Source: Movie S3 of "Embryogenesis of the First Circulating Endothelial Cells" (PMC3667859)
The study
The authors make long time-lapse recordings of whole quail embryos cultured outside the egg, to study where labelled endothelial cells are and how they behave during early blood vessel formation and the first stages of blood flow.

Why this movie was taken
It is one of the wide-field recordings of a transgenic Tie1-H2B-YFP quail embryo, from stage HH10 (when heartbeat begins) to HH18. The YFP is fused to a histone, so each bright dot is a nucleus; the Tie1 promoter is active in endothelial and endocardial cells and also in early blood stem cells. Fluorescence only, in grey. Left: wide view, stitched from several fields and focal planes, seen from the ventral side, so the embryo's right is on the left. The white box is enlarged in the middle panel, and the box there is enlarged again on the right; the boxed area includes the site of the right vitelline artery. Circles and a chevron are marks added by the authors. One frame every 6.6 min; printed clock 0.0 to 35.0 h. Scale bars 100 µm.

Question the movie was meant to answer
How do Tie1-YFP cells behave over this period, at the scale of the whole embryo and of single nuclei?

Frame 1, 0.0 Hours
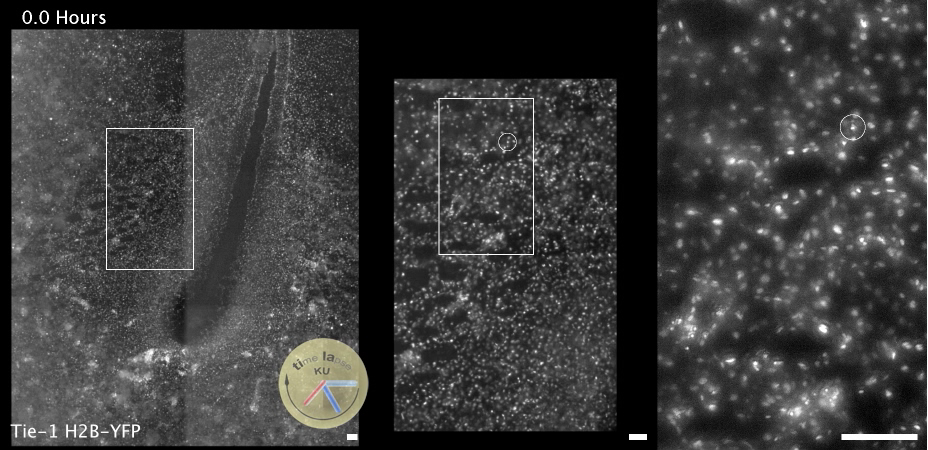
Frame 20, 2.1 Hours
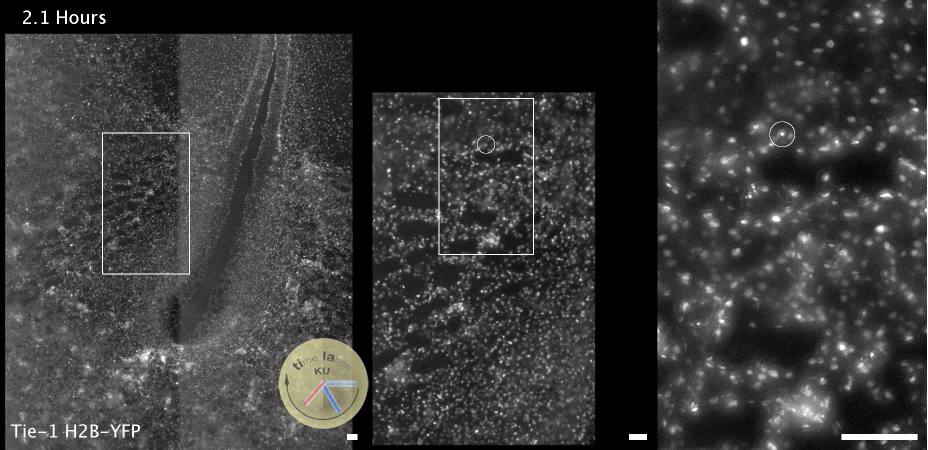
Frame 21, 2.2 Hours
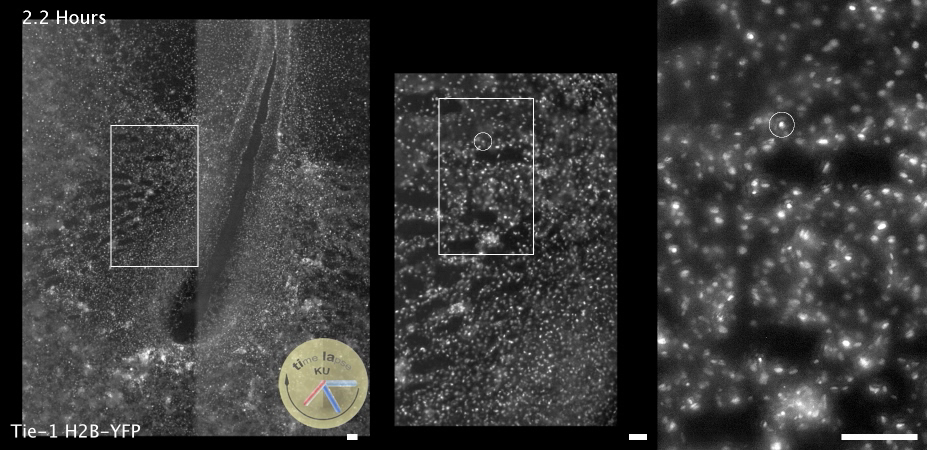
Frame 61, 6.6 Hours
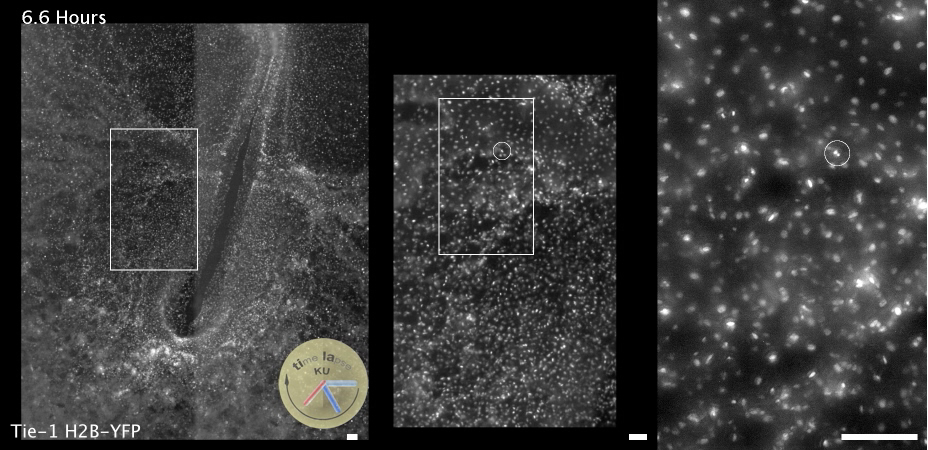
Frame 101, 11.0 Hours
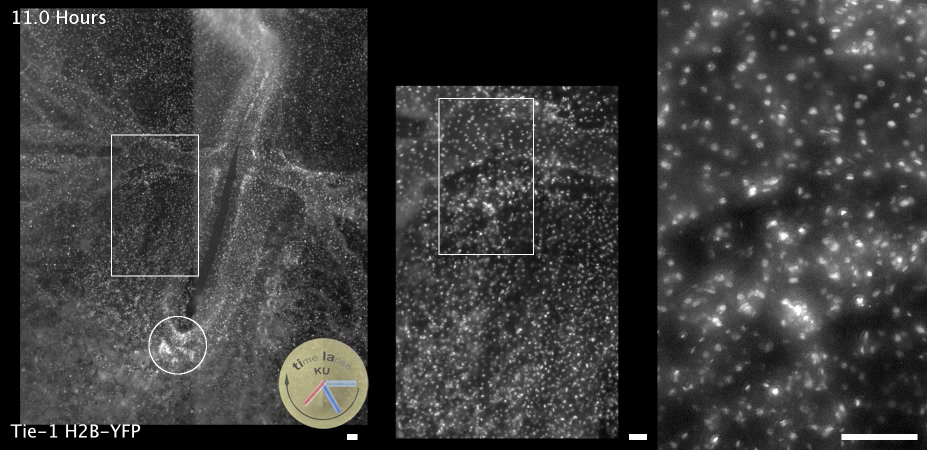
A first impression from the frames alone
Circled Tie1 cells jump laterally in bouts before any arterial trunk exists. Seen: three marked nuclei (about 0–3.7 h, 5.5–6.6 h, 6.8–7.7 h) pause and then advance, all away from the axis. The first two each make a step of about 35–40 µm in one 6.6-min interval (notes, near 3.2 and 6.5 h) while neighbouring nuclei barely move. Known: blood in a vitelline artery runs laterally, away from the axis, and free blood moves much faster than this. Inference: loosely attached endothelial or early blood cells may be rolling or ratcheting along still narrow lumens, so they would report weak or intermittent flow with an arterial direction hours before the trunk appears. A fast migratory burst, or the mark changing cells, are the alternatives. The circled object is large and hazy at 5.9 h and a compact double spot at 6.6 h, so identity across that interval is not secure.

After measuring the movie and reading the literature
Circled vessel cells hop outward: authors' rolling cells
Three objects circled in the movie do move away from the embryo's midline, two of them with one large hop, but the authors circled them precisely as examples of cells rolling in early blood flow, and unmarked cells give no robust outward bias.

At the start of this recording the future right vitelline artery is still a honeycomb of small channels. The question is whether cells hopping through it already show blood flow toward the yolk sac. What would settle that, namely seconds-scale imaging of lumen and flow and a stopped-heart control, cannot be done on this movie, and the test that could be run, the direction of unmarked cells, gave no robust bias.

The marked movement is real. With surrounding tissue motion removed, 3 of 3 circled objects end further from the axis and 49 of 52 steps are lateral. The first travels about 290 µm in 34 intervals, the second 85 µm and the third 47 µm. Only two steps are large, 38 and 44 µm, one each in the first two objects. At both, the old site dims while a bright nucleus appears at a formerly dim one, so a switch of mark is unlikely but not excluded. The second object starts within a clump and the third is a group of puncta. By eye, a vessel may already be gathering when they are marked.

The finding is not new. The authors circled these objects to show this behaviour: the text cites the same three windows as cells entering circulation and as rolling cells, and defines saltation as start-and-stop transport by flow. S9 and S10 show slow, author-marked cells in vessels already carrying flow. Fig. 3 is a later still.

The paper does not, in the text read, state direction. Lateral is arterial, and opposite to the medial movement reported for vitelline endothelium in this line. But these are three selected objects. Among unmarked fast spots one strict criterion gave 28 lateral against 12 medial in frames 1-50; looser criteria lost the bias and the next window gave 3 against 6. Tracks showed none, and slower three-frame links were medial in later windows. These tests only partly recover the circled cells, so their nulls are weak.

Rolling and snagging under weak early flow is the best account, about 65%. Cause, position in a lumen and cell identity were not tested. Active migration remains the main rival, since 50 of 52 steps are modest and plexus cells move in opposite directions anyway. The paper itself calls flow at HH10-11 inconsistent. The mechanism is the authors' own; the directional extension is unproven.

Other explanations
1. Fast active migration in the plexus (about 20%). For: chains of endothelial cells move at varied rates and in opposite directions even along one segment; 50 of 52 steps are below 35 µm. Against: 2 jumps of 38-44 µm in one interval; reported medial movement in vitelline vessels.

2. Mark switched to another nucleus at a jump (about 8%). For: 6.6-min sampling, roughly 350-380 detected spots per panel, a clump at frames 55-58. Against: paired source loss and target gain at 2 of 2 jumps.

3. Phagocyte or dying cell with YFP fragments (about 5%, circle 3 mainly). For: 2-4 puncta in 9 of 9 marked frames of circle 3. Against: the authors report circulating Tie1-YFP cells negative for CD45 and a phagocyte dye, in other samples.

4. Drift, stitching or deformation (under 2%). At the 2 jumps the local median tissue shift was 1-2 px, against 26-29 px laterally for the circle.

Whatever the mechanism, author selection alone could make 3 of 3 objects lateral.

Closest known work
Nearest: PMC3667859 (source, opened): same embryo, same three objects, same rolling-in-flow explanation. What is left as new is only the measured lateral direction of those three, which is not established for cells in general.

PMC2939056 (opened): same Tie1-H2B-YFP line, overlapping stages; plexus tubes conduct a rudimentary circulation, endothelial cells move at varied rates and directions, vitelline-vessel cells move medially. Differs: in the passages read, motion is treated as tissue drift or autonomous motility, not rolling.

PMC4382190 (opened): mouse; earliest flow has a retrograde component. Same stage question of first flow; no rolling cells in the passages read. It also warns against reading a steady direction from early flow.

PMC3195083 (opened): quail-chick chimeras; extra-embryonic origin of circulating endothelial cells, and QH1 also marks macrophages. Bears on identity, not motion.

PMC7478591 and PMC11137303: abstract openings only, on flow and remodelling.

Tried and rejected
Measurements against a lateral bias or inconclusive:
- Pairwise displacements of unmatched spots: lateral and medial counts about equal beyond 20 µm; at 5-11 µm medial exceeds lateral in every window (772 lateral vs 1207 medial in frames 1-35), possibly alignment misfit.
- Three-frame links at 5-9 µm per frame: 115 lateral vs 123 medial in frames 1-34; 16 vs 38 in frames 51-62; 42 vs 90 in frames 81-129, so medial in later windows.
- Tracks of at least 6 steps, frames 1-50: 63 lateral vs 53 medial above 3 µm/frame (p = 0.40), 22 vs 14 above 4 (p = 0.24), 5 vs 4 above 5; frames 51-90: 14 vs 15 and 5 vs 6 above 3 and 4.
- Fast triples, strict: 28 vs 12 (frames 1-50), 3 vs 6 (50-80), 4 vs 3 (80-129); looser criteria not significant.

Weak controls: the tracker recovered only frames 13-26 of circle 1 and neither other circle; strict triples found circle 1 twice and no other circle. These nulls are therefore weak.

Other movies: S9 arrowhead tracks go in mixed directions; a 30 px accumulated drift correction is probably spurious and is comparable to the small steps, so only the largest steps can be trusted. S10 is one cell over 14 intervals. S2 correlation gave no usable onset signal.

